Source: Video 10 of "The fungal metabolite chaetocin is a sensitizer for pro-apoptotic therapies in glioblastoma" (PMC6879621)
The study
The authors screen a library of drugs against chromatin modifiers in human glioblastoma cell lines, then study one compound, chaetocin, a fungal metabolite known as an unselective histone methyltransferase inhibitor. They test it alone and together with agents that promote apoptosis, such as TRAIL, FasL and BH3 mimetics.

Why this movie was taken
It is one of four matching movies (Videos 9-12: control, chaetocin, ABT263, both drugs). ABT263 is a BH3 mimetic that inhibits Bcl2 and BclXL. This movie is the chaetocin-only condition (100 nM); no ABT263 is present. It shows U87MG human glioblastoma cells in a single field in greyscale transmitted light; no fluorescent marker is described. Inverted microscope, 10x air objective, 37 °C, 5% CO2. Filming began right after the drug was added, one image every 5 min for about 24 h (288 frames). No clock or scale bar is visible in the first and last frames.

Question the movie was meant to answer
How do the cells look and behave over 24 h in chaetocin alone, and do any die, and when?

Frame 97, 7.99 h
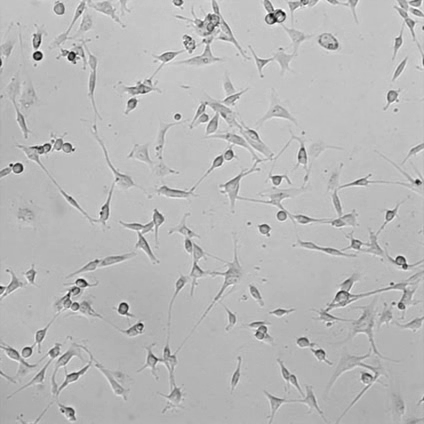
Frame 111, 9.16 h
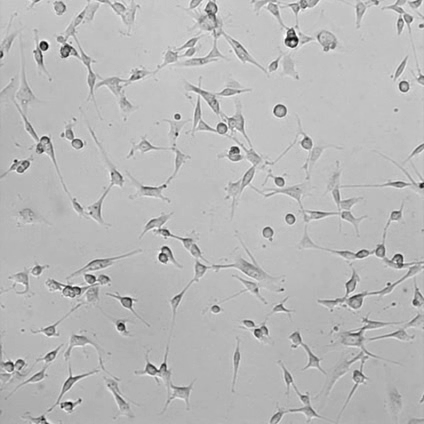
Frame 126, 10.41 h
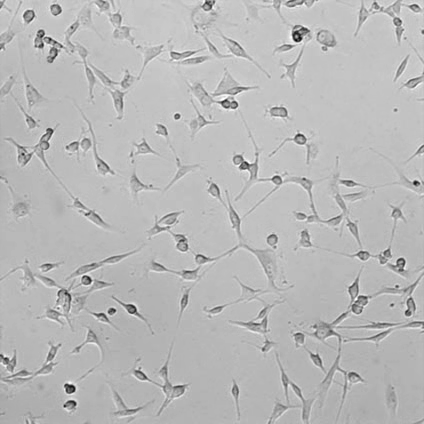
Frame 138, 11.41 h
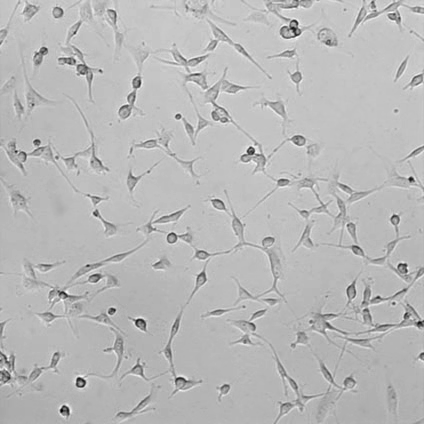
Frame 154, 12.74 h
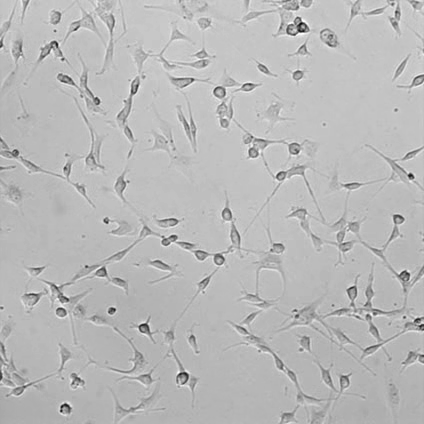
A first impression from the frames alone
A sphere docks on a flat cell, appears to be taken in over hours, and ends as a vacuolated body ringed by the host: possible entosis-like cell-in-cell event. Seen: the story starts earlier than the notes' 15.2 h. A spindle is a smooth sphere by about 8 h and does not divide when the smaller sphere beside it does. It reaches the upper end of a broad flat cell by about 10.4-11.4 h and rides on it until about 15 h. It then crumples (15.7-17.2 h) and becomes dark knobs on the flat cell's edge (17.7-18.6 h). By 19.1-20.4 h it is an oval body over the host. From about 21 h it is a round profile with an adjacent crescent, surrounded by a thin granular margin, and at 23.9 h it shows two stacked vacuole-like profiles. Known: in entosis a detached but live, rounded cell enters a neighbour and sits in a vacuole; phagocytosis of a dying cell can look similar. Inference: prolonged loss of adhesion may turn a cell into the inner partner. One cell lying on another, or a stressed cell contracting to a fried-egg shape, remains possible.

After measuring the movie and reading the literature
Rounded tumour cell lands on flat neighbour
One rounded glioblastoma cell in a chaetocin-treated field never divides, sticks to a flat neighbour, crumples on its edge and ends up in the same outline while the neighbour shrinks, but the movie cannot show whether it was swallowed or just lies on top.

The deciding tests, optical sections and a death marker, cannot be run on this movie. The first reader's description of one pair holds up; the entosis label stays a minor possibility.

What is seen. In Video 10 a small attached cell carrying a dark bleb rounds up within one frame at about 8 h. A sphere nearby divides at 9.2 h; this one never does. A large flat cell with two nucleoli moves up and they touch by about 11 h. The sphere rides on the flat cell's edge for some four hours. From 15.5 h it loses its round outline, becomes a folded object, then a knobbed bar along the flat cell's margin, and by 19-20 h a smooth oval. From 21.3 h there is one sharply round profile with an arc and a dark granule beside it, and at the end a second granular bulge. A track finds it in 190 of 192 frames with a median step near one pixel, though edges merge at 15.5-17.6 h.

What it means. The body does not shrink like a corpse being digested: its projected area goes from about 104 px to over 200 px, perhaps with host material. The pair's footprint falls from about 918 to 470 px as the host withdraws its arms. A contracting cell with another lying on it would look like this; so would engulfment. Entosis proper is less likely, because the sphere deforms at the host's edge before any enclosure. Against my reading, the final profile is sharply round and centred for 2.5 h, and no other inspected rounded cell ended that way.

Counts. Among rounded cells followed for at least 1.5 h, 26 of 40 endings here and 26 of 47 in the control were inspected: 1 and 0 ended as a ringed body. One event cannot be tied to the drug, and long rounding is as common in control. The full sequence was seen in 0 of 4 other movies, but parts of it occur in both untreated controls. A sphere in Video 14 sits beside a flat cell for over ten hours without entering. One cell here becomes a granular 'fried egg' with no visible partner being taken in.

Literature. The source paper counts live and dead cells; no cell-in-cell mention was found in the passages, Figs. 1 and 3, Supplementary Fig. 4 or supplement text. Uptake of dead cells over 2-10 h is known in a study whose panel includes U87 (PMC7648987). No chaetocin link was found.

Verdict: a real, well-traced single event of a known or trivial kind; enclosure, cell death and cause are untested.

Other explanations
1. Uptake of a dying cell or its remains by a living neighbour (non-professional phagocytosis), about 30%. For: hours of adhesion, loss of smooth outline before convergence, arc and dark granules at the end; a panel including U87 was used in such a study (PMC7648987). Against: the body grows in projection (104 to over 200 px), the host is itself contracting, and no optical section exists.
2. Entosis of a live rounded cell, about 10%. For: rounding without division, a 4-hour ride, a final round profile with an arc. Against: the sphere becomes a knobbed bar on the host's edge before any enclosure; long rounding is equally common in control and usually ends otherwise; entosis is mostly described in cadherin-bearing epithelial cells (established knowledge; review PMC9102690). n = 1.
3. The final round profile is the host's own rounded body, nucleus or vacuole, with the sphere reduced to the dark granule, about 8%. For: the final area is twice the sphere's, the host nucleus vanishes beneath it, a second bulge appears late. Against: the oval-to-round profile is continuous with the knobbed body (frames 226-260).
4. Tracking swap or video artefact, about 2%: small steps, no repeated frames.

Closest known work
Nearest opened: PMC7648987 (passages). Sixteen cell lines studied for cell-in-cell structures; glioblastoma U87, U138, U251 and T98G are listed. Heat-killed cells (shown for BEAS-2B) are adhered to and engulfed within 2-10 h; tumour-line mean rate 1.2%. Same: glioblastoma lines in the panel, uptake over hours, rare. Differs: prey killed beforehand, two-colour labels and z-sections, no chaetocin. I did not read a U87-specific rate. Left as new: only one unproven event in a chaetocin-treated field.
PMC9102690 (opened, passages): review of entosis with matrix detachment as a trigger; no passage on glioma returned. Same: detachment leading to entry. Differs: cell type and proof.
PMC5399187 (opened): chaetocin causes apoptosis and autophagy in hepatoma cells; no match for entosis, cell-in-cell, engulf or vacuol.
PMC6695441 (opened): non-professional phagocytosis in normal cells; no match for glioblastoma terms.
Not opened, search entries only: PMC5505699, mitotic entosis in adherent epithelial cells; PMC9632905, engulfment by senescent tumour cells; PMC6213452, methylselenoesters inducing entosis in pancreatic cancer cells.

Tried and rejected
Template matching of the final ringed body across five movies: recovered its own source best (0.82, not independent), but other hits up to 0.78 were free spheres and blank patches, so it cannot count events. V13 has different contrast and scored low for that reason; not evidence of absence.
Texture footprint of the host: leaked in many frames; only clean frames used.
Long-rounded-cell tracker: finds the index sphere (track 6, frames 64-127) but breaks once it touches the host; endings were checked by fixed-window thumbnails for 26 of 40 and 26 of 47 tracks only, so it is a rough denominator. Control track 20 ends as a crumpled body on flat cells and is ambiguous.
V14 round profile near (350,205): a single cell spreading and rounding. V9 sphere near (255,248): beside a flat cell for about 4 h, then divides and its daughters leave.

